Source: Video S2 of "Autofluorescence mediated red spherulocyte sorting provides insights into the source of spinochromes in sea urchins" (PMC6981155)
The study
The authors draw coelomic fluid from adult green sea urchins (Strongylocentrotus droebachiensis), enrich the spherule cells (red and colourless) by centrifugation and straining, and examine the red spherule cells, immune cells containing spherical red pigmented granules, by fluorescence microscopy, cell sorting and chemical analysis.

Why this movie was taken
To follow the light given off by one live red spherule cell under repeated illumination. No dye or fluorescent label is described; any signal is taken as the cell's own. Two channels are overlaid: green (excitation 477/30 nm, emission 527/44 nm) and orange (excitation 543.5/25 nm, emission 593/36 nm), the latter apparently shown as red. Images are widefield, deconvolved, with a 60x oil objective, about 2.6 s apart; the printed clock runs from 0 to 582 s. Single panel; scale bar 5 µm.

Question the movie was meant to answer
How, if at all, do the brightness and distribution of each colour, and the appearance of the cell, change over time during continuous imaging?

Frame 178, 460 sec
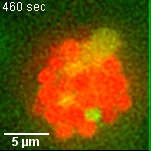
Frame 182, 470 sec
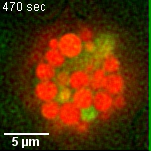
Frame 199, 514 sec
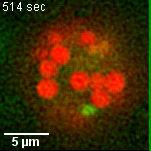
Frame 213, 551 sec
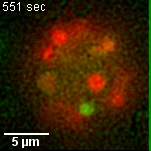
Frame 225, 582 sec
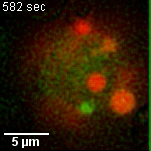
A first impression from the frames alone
Spherules gain 527 nm emission just before each is lost. Seen: nearly all tracked freed spherules shift toward 527 nm emission and then vanish within about 1-2 frames, while neighbours stay sharp. The clearest cases are the upper-left pair, already shifted at 530 s and lost by 533 s, and the lower-left spherule, shifted at 548 s and a dim ghost at 551 s. Established: naphthoquinone spectra depend on ionisation, packing and oxidation. Inference: the spherule membrane becomes leaky first, so the lumen's pH, packing or chemistry changes, and osmotic lysis follows. This would make the colour change an optical warning of spherule failure. A rupture caught between the two channel exposures could mimic a one-frame gain, but not gains that last two frames.

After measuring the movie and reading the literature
Dying pigment granules' green tint is mostly timing
In one burst sea urchin immune cell, nearly all tracked granules look greener in their last visible frame; for most this is explained by a dark gap in a later-taken green picture filling in as the granule breaks, while 5 of 12 green slightly earlier, which may be a slow leak.

Two tests this claim needs cannot be run: the delay between the orange and green exposures could not be measured, and no other movie has green at a useful frame rate. Evidence comes from one cell.

The first reader saw freed spherules turn orange-yellow just before vanishing and proposed a warning of membrane failure. Something real happens. At the last visible orange frame, green inside the disc relative to its surround exceeds the null in 11 of 12 spherules, while time-matched survivors do not change. Whole-field flicker, which is large, is not the sole cause.

What is seen differs from the description. Intact spherules mostly appear as dark holes in green. At loss the hole fills to about the surrounding level and in most cases stays filled after the orange has gone. Only a few clearly exceed their surround. Orange is clipped, so the tint is not a true ratio and early pigment loss is hidden.

Timing explains part. At frame 176 the same merged image shows an intact cell in orange and a burst cell in green; orange shows the burst one frame later. Green therefore appears to be exposed after orange, so a spherule breaking in between looks intact in one and lysed in the other. Video S3 shows comparable mismatches between orange and brightfield in 4 of 26 losses; 25 of 26 show under 25% clearing one frame earlier. That selection favours abrupt losses.

Results against a pure timing account must be stated. Five of 12 spherules already exceed the null one frame before, and two of these two frames before; a gap shorter than a frame cannot produce that. In one (I) orange does not fall while green rises, and in another (O) mostly unclipped orange increases. Green also leads in 12 of 13 losses overall, which a half-cycle gap would give only 0.2% of the time. The other seven show no earlier rise. Four of the five early ones then lose orange gradually, which suits a slow leak behind clipped orange, but that is inference.

The source paper already reports that sacs vanish in orange and green then becomes more visible; Fig. 1E and Fig. S1 add no timing. The nearest outside case is acridine orange lysosomes turning green as they leak under blue light. What remains is the graded lead in 5 of 12. Commitment: shadow loss with later green exposure plus slow leaks, about 60%; a true early change, about 20%; dilution effects, about 15%. Cause and chemistry are untested. Simultaneous two-band, unclipped recording would decide.

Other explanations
1. True early permeability or chemistry change, ahead of pigment loss (first reader), about 20%. For: graded rise in 5 of 12 beyond null; I and O show no orange fall while green rises. Against: 7 of 12 show no earlier rise; most discs only reach the level of the surround; in S3, 25 of 26 losses show under 25% clearing one frame earlier, though that selection required an abrupt orange drop and so misses slow leakers. Chemistry is untested.

2. Relief of self-quenching or inner filtering by dilution, about 15%. For: excess in K, A, M, I, G; unclipped orange rises at t0 in E and J (227 to 243, 235 to 243). Against: surviving neighbour L also rises (230 to 244, frames 209-211) without loss; J's disc never exceeds its ring.

3. Global green flicker or display scaling as sole cause, about 3%: survivors do not change locally.

4. Focus loss, about 2%: profiles examined do not widen.

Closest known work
Nearest opened: PMC6981155 (source): same movie; reports sac loss then more visible green. Left as new: only the per-spherule timing, i.e. green rising at or before the last orange frame, graded in 5 of 12.
PMC10459729 (opened): blue light makes acridine orange lysosomes leak, with a red-to-green shift. Same: light-driven organelle failure with greening. Different: an added dye whose greening marks leakage, not a stage before it.
PMC9158258 (not opened; search hit): A2E and blue light permeabilise lysosomes. PMC1177971 (not opened; search hit): light alters anthocyanin vacuoles.
Searches for sea urchin spherule colour change found no other match.

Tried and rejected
- Flicker as sole cause: rejected by ring and survivor controls.
- Haze flashes locked to losses: p=0.08 at t0, not used.
- Whole-frame channel offset: changes correlate best at zero lag; jumps at 99 and 152 occur in the same frame in both channels.
- Measuring the exposure gap: inconclusive.
- Timing as the sole explanation: rejected by the t-1 and t-2 rises; my first reading was too strong.
- Fate of the tinted lower-right spherule at 223-225: movie ends, untestable.

